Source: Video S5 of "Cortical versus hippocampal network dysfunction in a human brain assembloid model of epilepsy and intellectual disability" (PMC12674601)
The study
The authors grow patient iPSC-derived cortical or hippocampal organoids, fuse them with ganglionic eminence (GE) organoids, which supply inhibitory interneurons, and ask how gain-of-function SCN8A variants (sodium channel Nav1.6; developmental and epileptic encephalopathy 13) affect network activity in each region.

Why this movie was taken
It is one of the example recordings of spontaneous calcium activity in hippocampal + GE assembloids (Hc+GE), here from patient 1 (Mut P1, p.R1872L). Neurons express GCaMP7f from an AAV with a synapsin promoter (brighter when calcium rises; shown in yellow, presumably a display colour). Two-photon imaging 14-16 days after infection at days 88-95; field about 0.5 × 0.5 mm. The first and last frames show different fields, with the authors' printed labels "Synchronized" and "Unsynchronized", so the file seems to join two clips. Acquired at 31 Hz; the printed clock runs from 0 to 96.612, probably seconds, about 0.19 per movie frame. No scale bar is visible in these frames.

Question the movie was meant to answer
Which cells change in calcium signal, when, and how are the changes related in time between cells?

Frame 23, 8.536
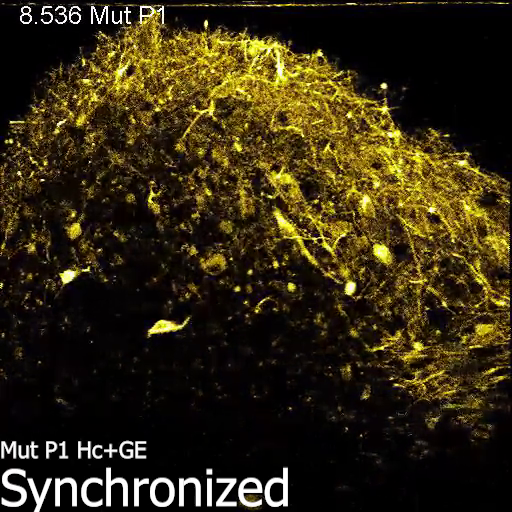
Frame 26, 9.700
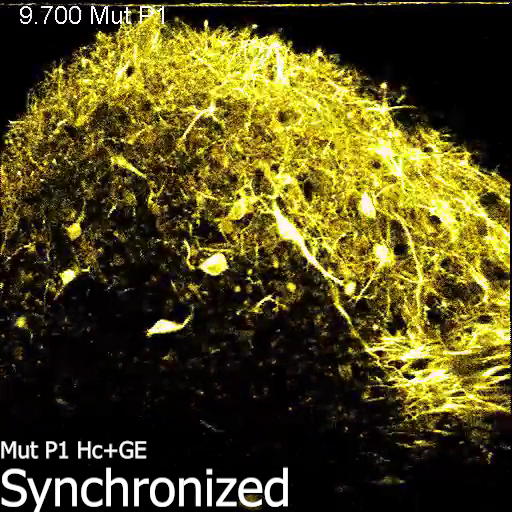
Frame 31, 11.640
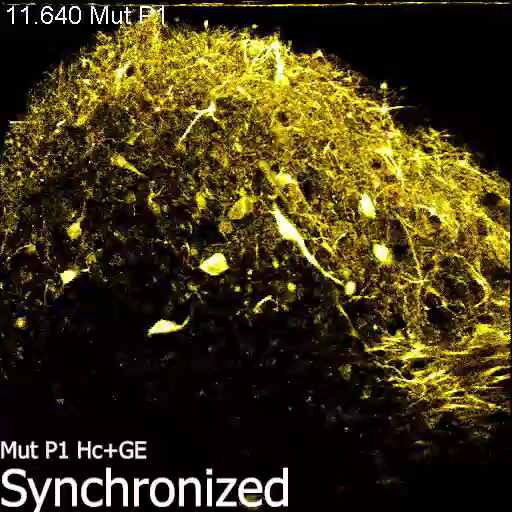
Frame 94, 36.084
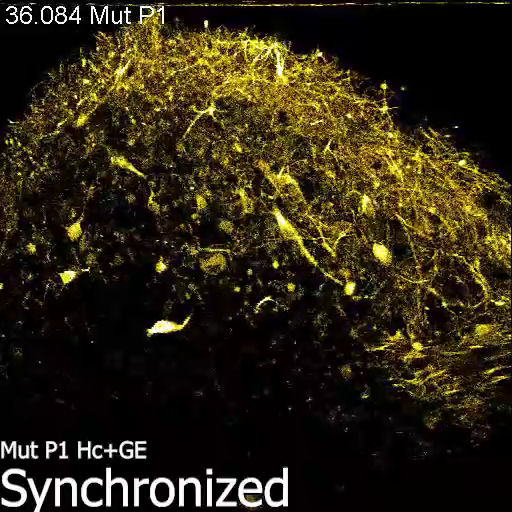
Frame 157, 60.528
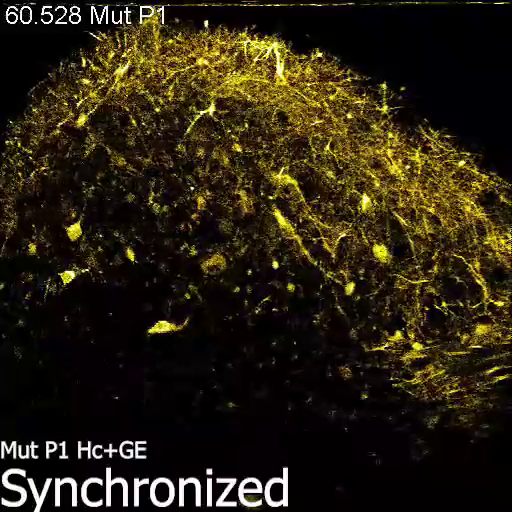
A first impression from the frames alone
The spindle neuron seems to sit out the beat after each strong response. By the earlier notes it responds strongly at about 10, 45 and 71.8, and the following event finds it weak or absent: modest at 19, almost nothing at 54.7, barely changed at 81. It nearly doubles again at 90. The silence at 54.7 is striking because the fibre zone rises as much then as at 45. A cell-specific refractory state lasting about one beat (slow potassium current, sodium pump hyperpolarization, sodium channel slow inactivation or depressed inputs) would explain membership that changes between events. Three strong responses are few, and leftover calcium could compress the next transient.

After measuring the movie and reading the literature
One neuron skips one shared network beat
In a lab-grown hippocampal tissue that pulses about every nine seconds, one spindle-shaped neuron clearly missed one of ten pulses that most of its active neighbours joined; whether it rests after each strong response cannot be settled from only three such cases.

The decisive test, many successive responses of one cell compared with event size, cannot be run on ten events, and no electrical recording or drug tests the cause.

The tissue in the 'Synchronized' clip pulses about every nine seconds: two very large events (10 and 72 s) and eight small ones. The spindle-shaped neuron joins them unequally. In its thick process the rises are 97, 25, 34, 25, 55, 5, 8, 90, 13 and 61 display units. The first reader's description is right: all three responses that follow a strong one are low, at 19, 54 and 81.

The miss at 54 is solid. After subtracting the surroundings, the soma rises 0.4, against 40 at 45 s. Baseline and saturation match, drift is below half a pixel, and 9 of 9 shifted regions show the drop. The fibre zone rises equally in both events, and of 15 other separate sites strong at 45, 12 kept at least half their response at 54 while 2 fell below 0.3. So this neuron and a few sites missed an event that most active neighbours joined.

Whether the neuron rests after a strong response is undecided. In the process, 19 and 81 are within the range expected from event size, and the relation to the previous response vanishes after correction (r = -0.04). The weak 62 event follows a miss, which the reader left out. But the soma speaks the other way: after correction for field size outside the cell's region the three post-strong responses are the lowest (p = 0.012), and in never-saturated pixels two of the three remain low (p = 0.048). The idea was formed on the same events and several measures were tried, so these values are hints. My own simpler account, that the whole network alternates, also weakened: its correlation falls from -0.68 to -0.53 (p = 0.10) without the cell's region, and to -0.14 without the big events.

Fifty sites show no common refractory pattern, though a synthetic control says a minority would be missed. Other movies offer only intervals of 16 s or more.

I put variable membership without a private rest at about 50%, and a cell-specific refractory state at about 35%. Fig. 3G very probably plots this recording, with all ten columns of transients and differing rows, but marks only the two large events. Neurons that join some network events and not others are established in neonatal rat CA3 (PMC5487389). What is new is one example.

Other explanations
A. Refractory state of this cell for one beat; about 35%. For: raw 3 of 3 low. After correction for field size outside the cell's region, the soma residuals are still lowest post-strong (p = 0.012, all pixels); with only never-saturated pixels p = 0.048, where 54 and 81 are low but 19 is not, so 2 of 3. Partial rank lag-1 given size: -0.57 to -0.69 soma, -0.26 to -0.42 process. Against: process p = 0.083-0.131; size-corrected lag-1 soma -0.32, p = 0.24; the weak 62 event follows a miss; 36 to 45 rises from 25 to 55. The hypothesis was formed on these same ten events, several ROI versions were tested without correction, and 0.012 is the smallest p possible with 3 versus 6.
B. Refractoriness of the whole population here; under 5%. In 50 ROIs the size-corrected lag-1 median is 0.00 (p = 0.87); response after a strong one 0.48 (n = 137) versus 0.29 otherwise (n = 313). Synthetic control: test detects it if all cells have it (20/20), never at 30% or fewer (0/20), so a minority is not excluded.
C. Leftover calcium or saturation as cause of the 54 miss; about 5%. Baseline and saturation match the strong 45 event. For 19 it does contribute.
D. Focus or codec; about 5%. Checks above; slow axial drift is possible but cannot give a single miss.

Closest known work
Nearest: PMC5487389 (opened), neonatal rat CA3 giant depolarizing potentials. Same: the same neuron fires in some network events and not others (one cell spiked in only half), and its afterhyperpolarization grows with spikes fired. Differs: patch clamp, rodent, afterhyperpolarization peak at 0.7 s, no effect on the next event in the passages read.
PMC3795681 (opened): cortical cultures, adaptation of about 2-8 s plus synaptic depression set network bursts; dissociated, inhibition blocked.
PMC4635428 (opened): tadpole Na-pump afterhyperpolarization of about 1 min lowers firing reliability about 15% in the next episode in some neurons; closest to the proposed mechanism, other system, smaller effect.
PMC6739638 (opened): dissociated human organoid networks with synchronized and non-synchronized cells.
PMC13449929 (abstract opening only): post-burst refractoriness proposed in preterm human cortex.
Left as new: only an example of one missed event in a human SCN8A hippocampal assembloid.

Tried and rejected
Rejected: saturation, raised baseline, drift and ROI placement as causes of the 54 miss. Withdrawn: my earlier claim that network alternation explains 19 and 81, after it weakened without the cell's region and without the big events. Not found, with limited power: population-wide negative lag-1 relation. Repetition elsewhere: only longer intervals. Not pursued: the thin neurite toward the fibre zone brightens at 10 and 72 (93, 65) but hardly at 45 or 90 (6.5, 3) when the process is strong; it may belong to another cell.

